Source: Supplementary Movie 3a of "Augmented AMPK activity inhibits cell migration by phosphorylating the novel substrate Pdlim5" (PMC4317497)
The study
The authors study AMP-activated protein kinase (AMPK), an energy-sensing kinase, and its substrate Pdlim5, a protein associated with the actin cytoskeleton. They test what AMPK activity does to cell shape and movement in cultured mouse cells, using the AMPK activator AICAR and mouse embryonic fibroblasts (MEFs) with or without both AMPKα genes.

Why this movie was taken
It is one of four matching scratch assays (wild-type or AMPKα-null MEFs, each with or without 1 mM AICAR). This one should be wild-type MEFs without AICAR, the untreated reference; the genotype is inferred from the panel lettering, as no label is printed in the frames. Cells were plated on a collagen-coated glass dish, and 8 h later a scratch was made with a P-200 pipette tip. Single view, differential interference contrast (DIC), greyscale, no fluorescent marker. One image every 5 min for a total of 8 h in an incubator microscope. No clock or scale bar is printed.

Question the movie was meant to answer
How do untreated wild-type MEFs behave after the scratch over 8 h, in speed and direction of movement, for comparison with the other three conditions?

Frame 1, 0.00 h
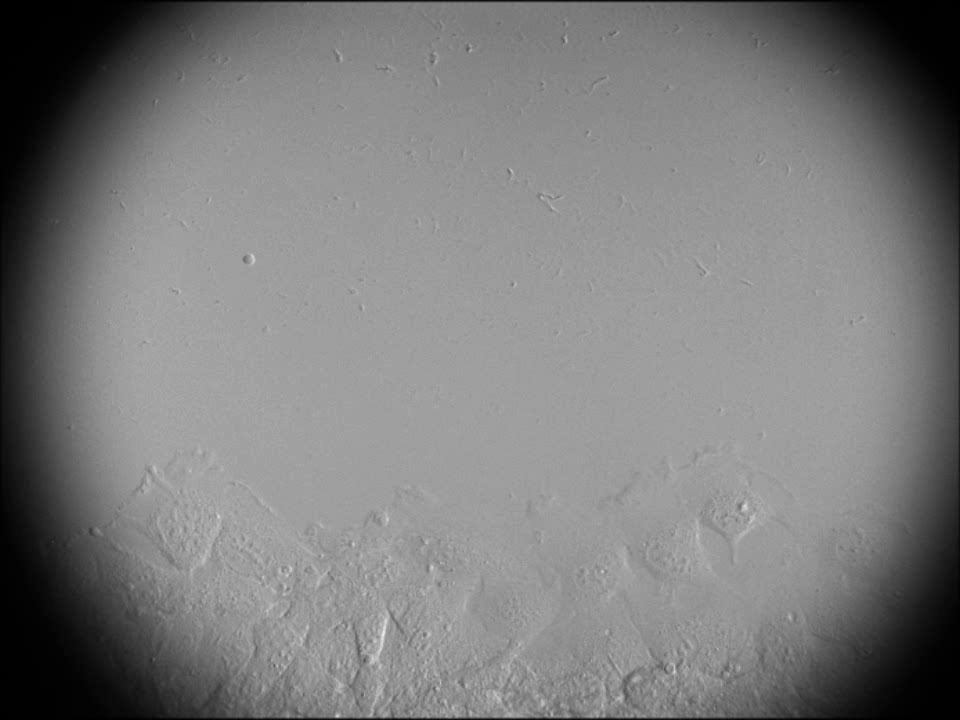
These mouse embryonic fibroblasts, presumably wild type, form one margin of a crowded layer on collagen-coated glass, and the scratch has removed their neighbours on one side. In fibroblasts generally, losing contact on one side frees that edge to protrude: Rac and Arp2/3 drive branched actin assembly into a thin lamellipodium, integrins grip the collagen through new adhesions, and myosin II on stress fibres pulls the body forward and releases the rear. AMPK senses a falling energy charge, and its substrate Pdlim5 sits on the actin cytoskeleton, so kinase activity could tune this cycle. Without AICAR, AMPK should be at its basal level, and this movie should give the reference speed and direction.

The margin cells already appear polarised toward the gap. Several extend broad, thin sheets with ruffled rims over the bare collagen, while their thick, granular bodies lie behind; one tapers to a short tail pointing back into the layer, as an unreleased rear would. The rims suggest actin protrusion had begun before this frame, probably in the interval after scratching, though a still image cannot show whether they are advancing. Behind them, cells are packed and overlapping. No cell has yet entered the open gap on its own, and the opposite margin lies outside the view.

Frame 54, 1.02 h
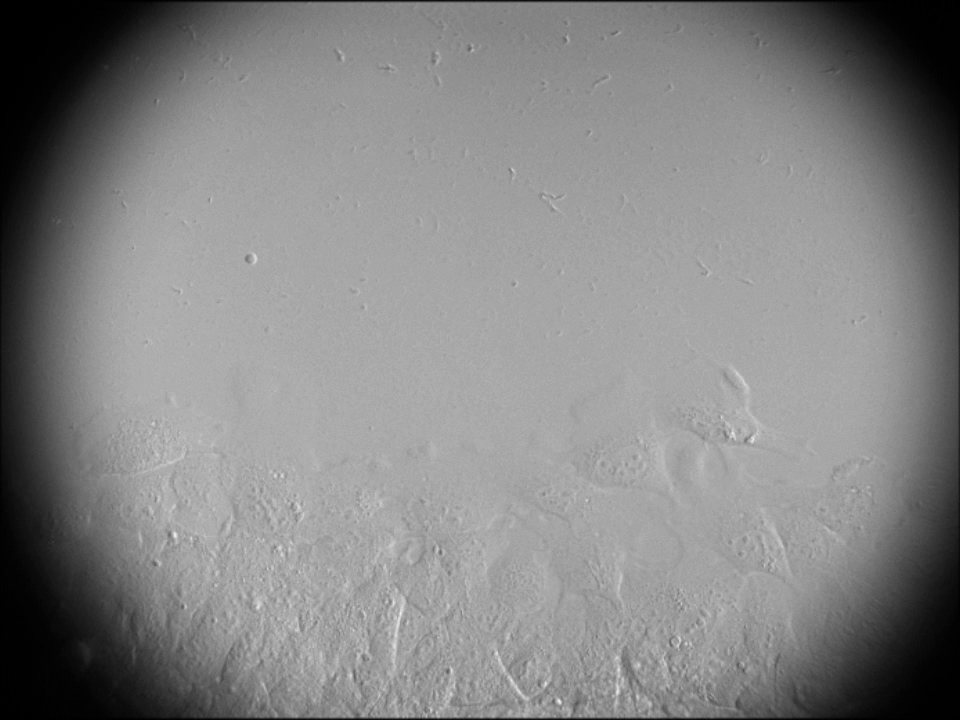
The margin fibroblasts are now migrating: their bodies follow their protrusions, and the whole front shifts about one cell-body length into the gap while the marks on the glass stay put. The leader at one end of the visible margin keeps a pointed rear for about 14 min, then draws it in and spreads into an arc, with a broad lamella ahead of a smooth, curved back edge. That sequence fits myosin II contraction as rear adhesions release, though neither is labelled here. This end leader then veers sideways along the margin, while its granular neighbour spreads a new thin lamella into the gap, probably by Arp2/3-driven actin assembly.

Toward the other end, the leader that began with a backward tail loses it too, but its body stretches obliquely, and by 1 h it carries a thick fold and lateral strands, suggesting poorly anchored protrusion or lingering side attachments. A companion advances beside it. Followers fill in behind, so the layer stays nearly continuous. Basal AMPK activity thus appears compatible with prompt, broadly gapward movement, pending comparison with the other conditions.

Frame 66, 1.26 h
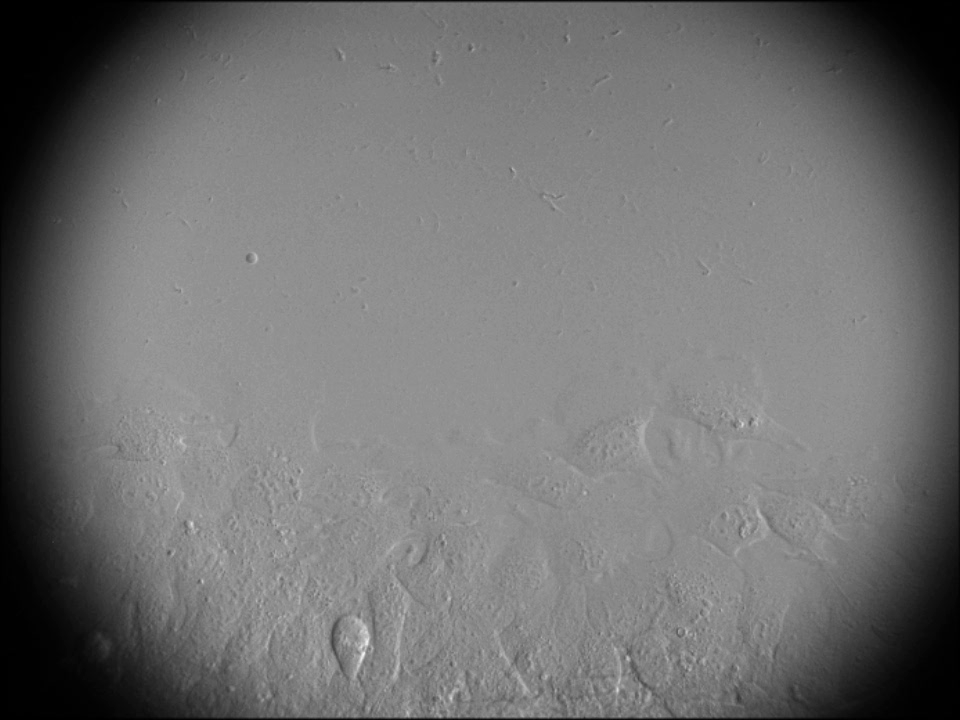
The leaders are rebuilding their fronts more than moving their bodies. The leader with the thick fold resolves it within about 7 min into a broad, ruffled lamella facing the gap, but keeps a lateral strand. This suggests its front has found better anchorage while a side attachment still holds it. The end leader also raises a gapward ruffle, so its sideways turn was not lasting. Its neighbour's thin sheet develops a folded side edge that then shortens, probably partial withdrawal after weak adhesion. Behind the margin, two followers contract into sharper, concave-sided shapes, as tension between adhesions would produce.

Deeper in the layer, one cell rounds into a thick, smooth teardrop, completing most of this between two successive images. It could be entering mitosis, with actomyosin stiffening its cortex as adhesions disassemble and its tail still attached; detachment or early death is also possible. Division into two daughters would settle it.

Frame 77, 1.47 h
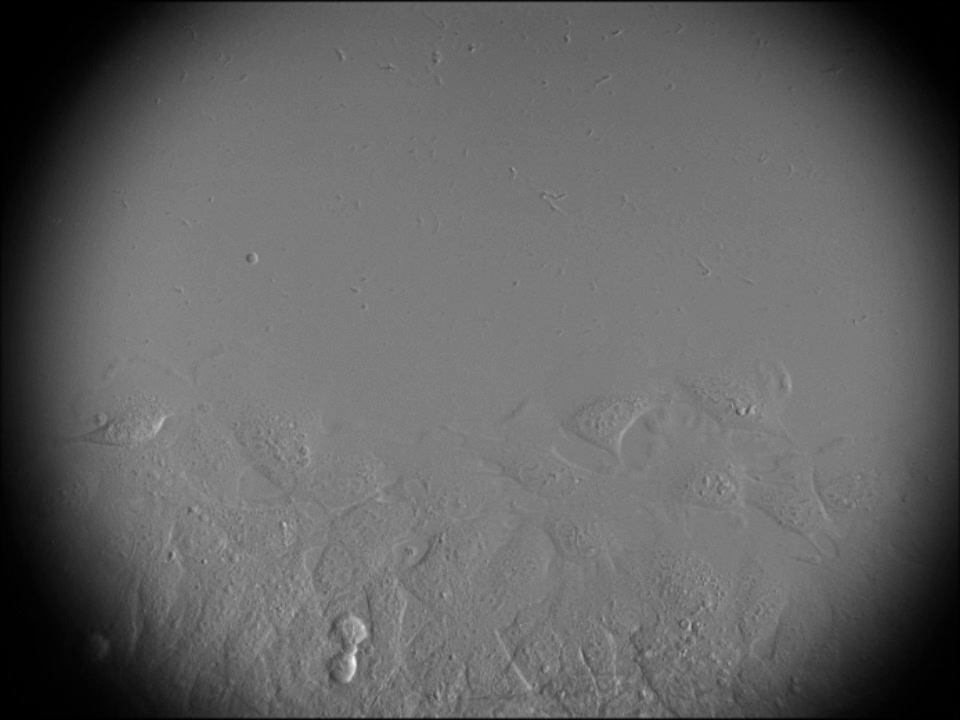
The rounded cell was in mitosis: it has now cleaved into two thick lobes joined by a narrow waist, which makes detachment or early death unlikely. It stayed a single body until the last step, so the furrow closed within about one imaging interval, as expected when RhoA drives an actomyosin ring after anaphase. Both daughters remain round and joined, so abscission and respreading are still to come. AMPK is also reported to act in mitosis, but one division says nothing about that here.

At the margin, the end leader pulls its spread body into a compact crescent with a taut rear, while its thin lamella reaches further into the gap. Its granular neighbour also moves gapward, leaving a flat, stretched area behind it. Protrusion and rear contraction are probably coupled in both. Toward the other end, the companion of the folded leader, now fan-shaped, draws its rear into a sharp point, whereas the folded leader raises a curled side fold that persists, suggesting weak adhesion there.

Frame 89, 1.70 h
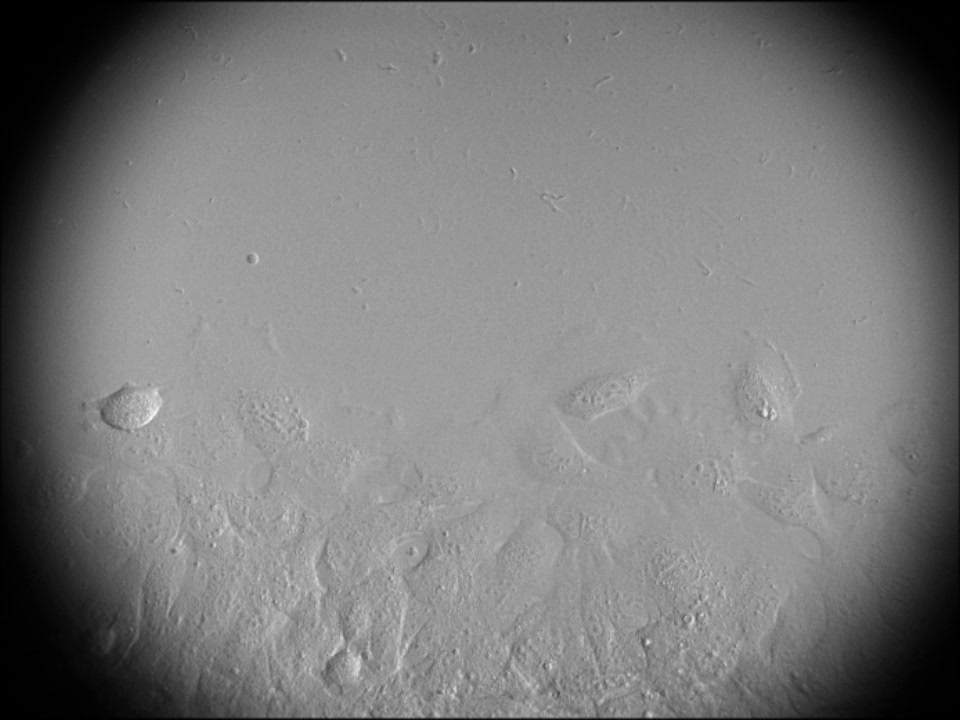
Two cells now sit at opposite ends of the adhesion cycle. The crescent-shaped leader withdraws its thin lamella and thickens into a smooth, rounded body, at first with a strand toward the gap and later only short spikes. Its earlier compaction, which I read as coupled protrusion and contraction, now looks more like the start of rounding. Mitotic entry is likely, with adhesions disassembling as the cortex stiffens, but collapse of a poorly anchored cell remains possible until it divides or respreads. Either way, it has paused as a leader.

Deep in the layer, the daughters move apart. One elongates and then flattens enough to blend into its neighbours, while the other stays rounder, so they regain adhesion at different rates.

The fan-shaped leader pulls in its pointed rear behind a broad gapward lamella. The other leader loses its curled fold and swings its body gapward behind a ruffled front, suggesting that the side constraint has eased.

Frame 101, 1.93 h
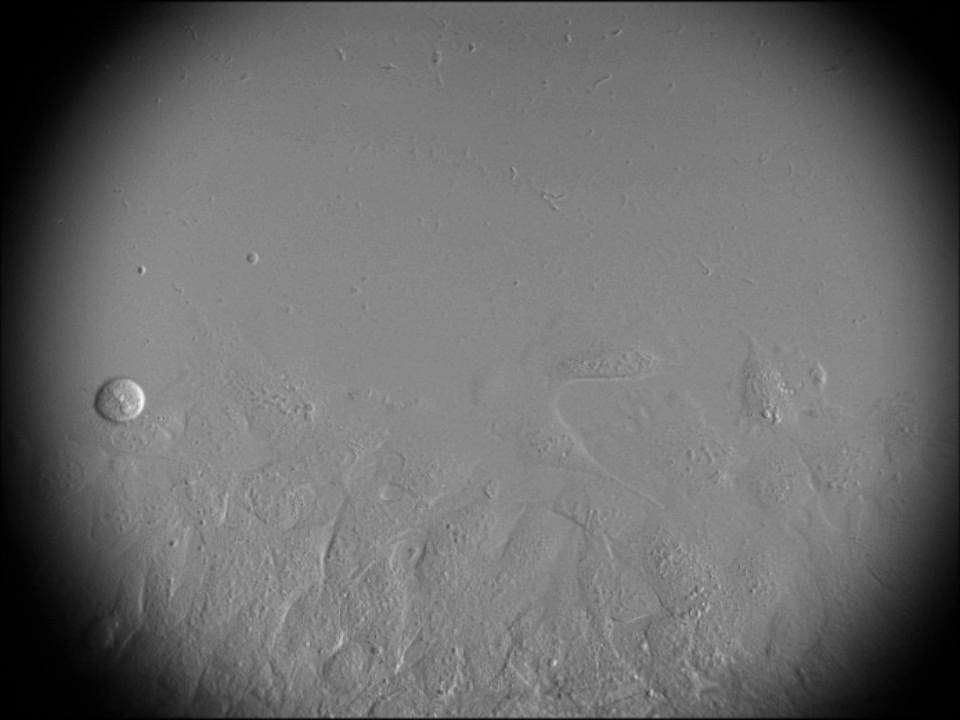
The rounding leader is almost certainly in mitosis. It first tightens into a smooth lens held by a side strand and short spikes, then becomes nearly spherical between 1.86 and 1.93 h as the visible strand disappears. That fits a stiffened actomyosin cortex and swelling pressure outpulling the last adhesions. Its interior now shows a central feature that could be chromosomes, but it has not divided, so collapse is not formally excluded. In the deep layer, the slower daughter flattens too, so it is regaining adhesion.

The fan-shaped leader keeps advancing. Its body lies crosswise behind a broad lamella, with a smooth concave rear, a shape that suggests a steady balance of protrusion in front and contraction behind. The follower beside it is stretched into a taut, curved edge with a long tail, probably pulled between adhesions.

The other leader stalls, keeping a gapward spike while its side lamella curls up again. My reading that its side constraint had eased was premature. Speed thus differs between neighbouring leaders even without AICAR.

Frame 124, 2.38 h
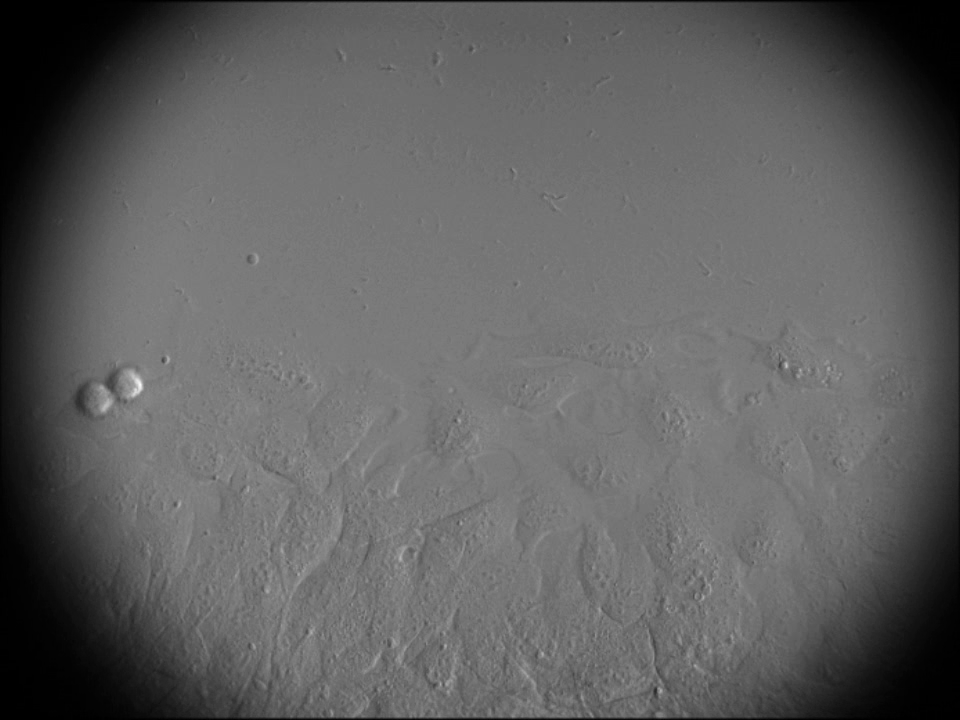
The margin leader was indeed in mitosis: it has divided, so collapse is ruled out. It stays a single sphere until 2.16 h, and by 2.30 h two lobes are joined by a narrow waist, as an actomyosin ring would produce. One lobe is briefly irregular, probably from cortical blebbing that relieves pressure during cleavage, and both are smooth and round by 2.38 h. The daughters still touch and have not respread, so this part of the edge remains without an active leader.

The stalled leader gives up its side lamella and contracts into a compact, oblique spindle by 2.16 h, then flattens and spreads again slightly further into the gap. Release of the side attachments probably let it reset its protrusion.

The fan-shaped leader advances only slightly. The follower beside it shortens its long tail and moves up, and cells now occupy much of the space behind the leaders, so followers restore continuity while the front itself gains little ground.

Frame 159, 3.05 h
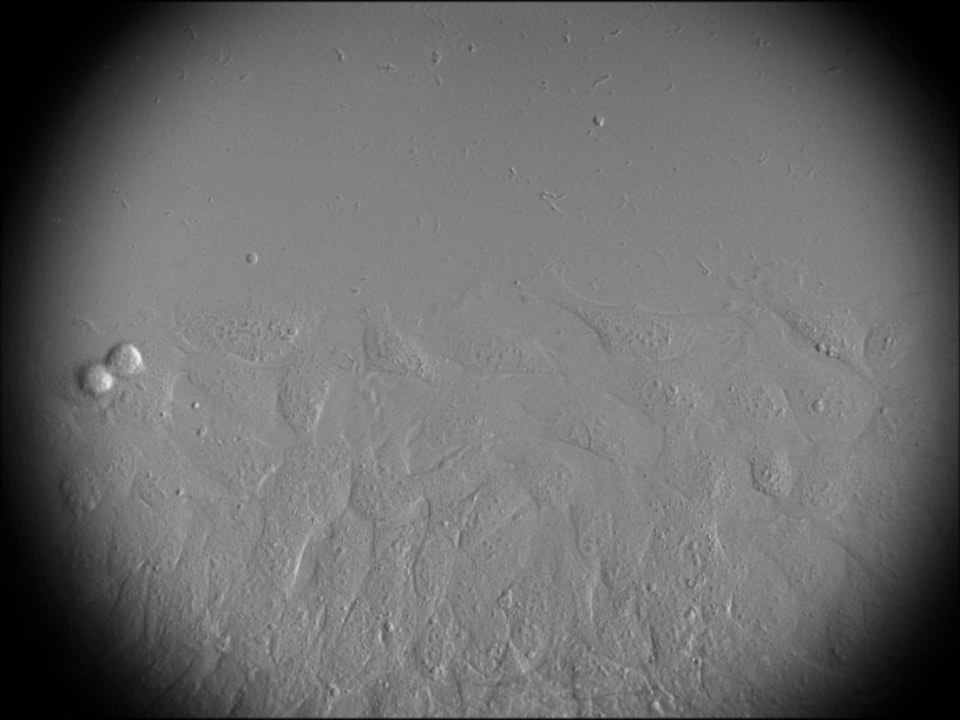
The front is gaining ground again, and leadership is being shared more widely. The granular neighbour of the mitotic pair moves gapward and becomes a wide fan with a smooth curved rear by 3.05 h, so this stretch has an active leader despite the division. Between it and the earlier fan-shaped leader, followers reach the margin and one spreads a broad thin lamella, probably because bare collagen lets Rac-driven protrusion persist. The fan-shaped leader extends a tapered gapward process, while the formerly stalled leader lengthens behind a ruffled front.

The margin daughters stay round and touching about 40 min after they appeared as two full spheres, longer than the deep pair took to flatten. Small surface projections come and go, but no lamella takes hold, so adhesion is probably rebuilt slowly there.

A deep follower becomes a compact teardrop by 2.49 h, then moves gapward and flattens somewhat without dividing, so contraction for migration is likelier than mitosis here.

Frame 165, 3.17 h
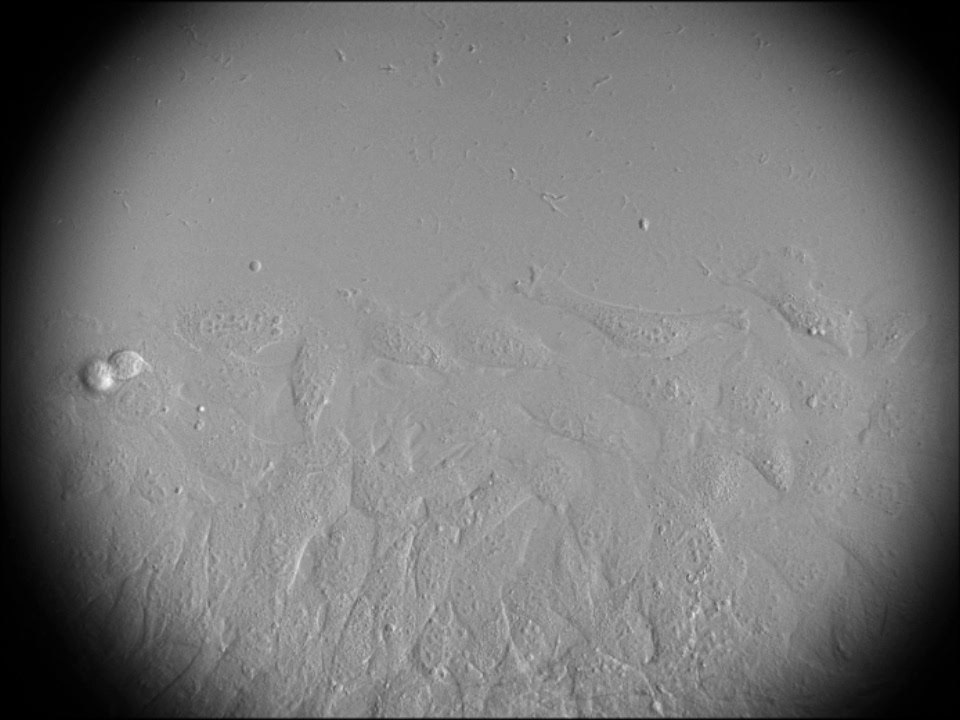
One margin daughter is beginning to re-adhere. It changes from a sphere to an oval with a pointed end and a thin strand running back over the adjacent cell, while its sister stays round and touching. The strand could be a new attachment or a retained fibre now under tension. Either way, the asymmetry resembles that of the deep pair, so the daughters probably regain adhesion at different rates here too.

The fan-shaped leader becomes a long crosswise spindle, with a ruffled gapward end, a blunt knob at the opposite end and a taut concave edge between them. Two opposed anchorages probably share its tension, so its body gains little ground. The formerly stalled leader does better, moving gapward behind a broad ruffled lamella. Near the granular leader, a follower narrows into a spindle with a tail into the layer and moves up, consistent with protrusion ahead of a slowly releasing rear. Leaders thus still alternate between advance and reorganisation.

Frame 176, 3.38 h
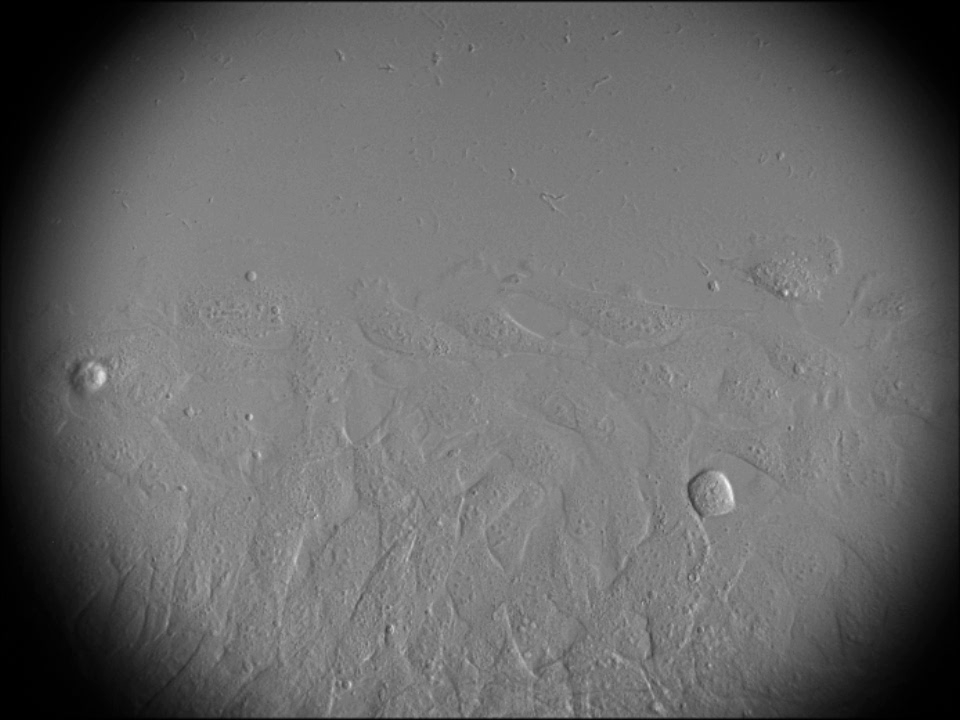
One margin daughter has re-adhered: the oval one thins by 3.29 h and, between 3.34 and 3.38 h, flattens into the layer, while its sister stays spherical. That confirms the unequal respreading I suggested, and probably reflects different rebuilding of integrin adhesions.

Deep behind the formerly stalled leader, another cell thickens by 3.29 h, then becomes a compact, smooth-edged body by 3.38 h, with a tail still anchored in the layer. The abrupt final step suggests mitotic rounding, but an earlier teardrop follower flattened again without dividing, so this needs a cleavage to settle it.

The formerly stalled leader draws in its trailing end and brings its body gapward behind a broad lamella, as rear release with myosin contraction would allow. The spindle-shaped leader barely moves; its rear knob gives way to a thin process and its body flattens, so one anchorage may be loosening. Next to it, a follower edges forward behind a thin lamella, and the granular leader gains a little ground.

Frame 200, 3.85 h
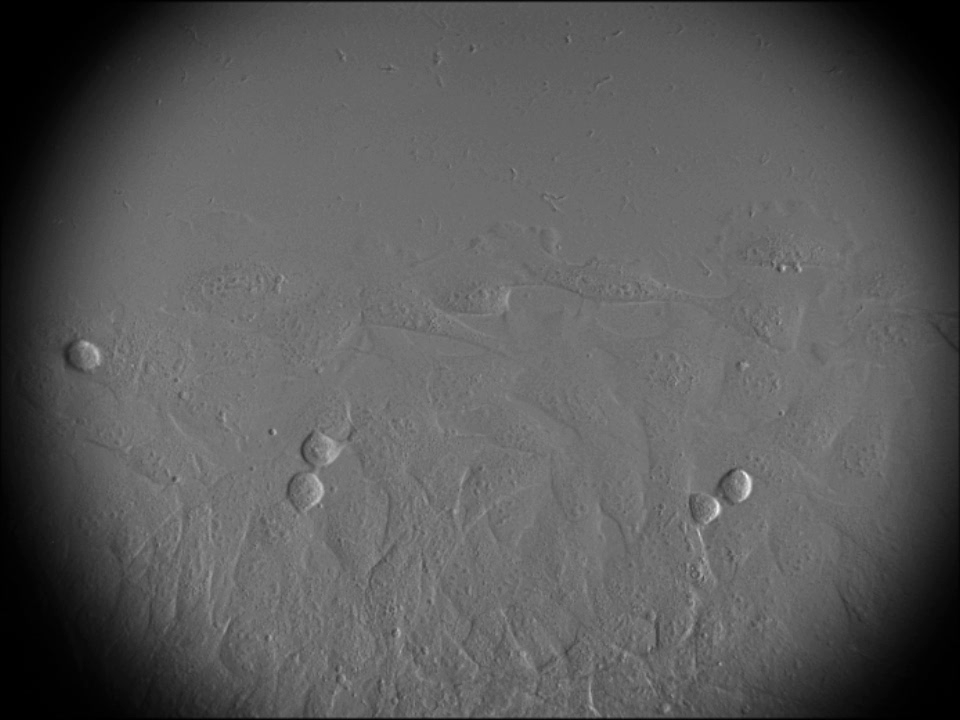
The layer is dividing and advancing together. The compact cell behind the formerly stalled leader was in mitosis: it is spherical at 3.54 h and two lobes with small blebs at 3.61 h, probably as cortical pressure is relieved during cleavage. Its daughters remain round, one still tethered by the old tail. A second deep cell, behind the granular leader, draws in by 3.61 h but stays angular on taut strands at 3.77 h, then is two round daughters at 3.85 h. Residual attachments therefore do not prevent cleavage, and in other cells such retraction fibres guide respreading.

The remaining margin daughter is still spherical about 1.5 h after cleavage, so poor access to collagen or failing health is now possible.

Meanwhile the formerly stalled and granular leaders move their bodies gapward behind wide, thin lamellae. The spindle-shaped leader also shifts forward, suggesting that one anchorage did loosen, while its neighbour gathers its rear into a sharp edge behind fresh ruffles.

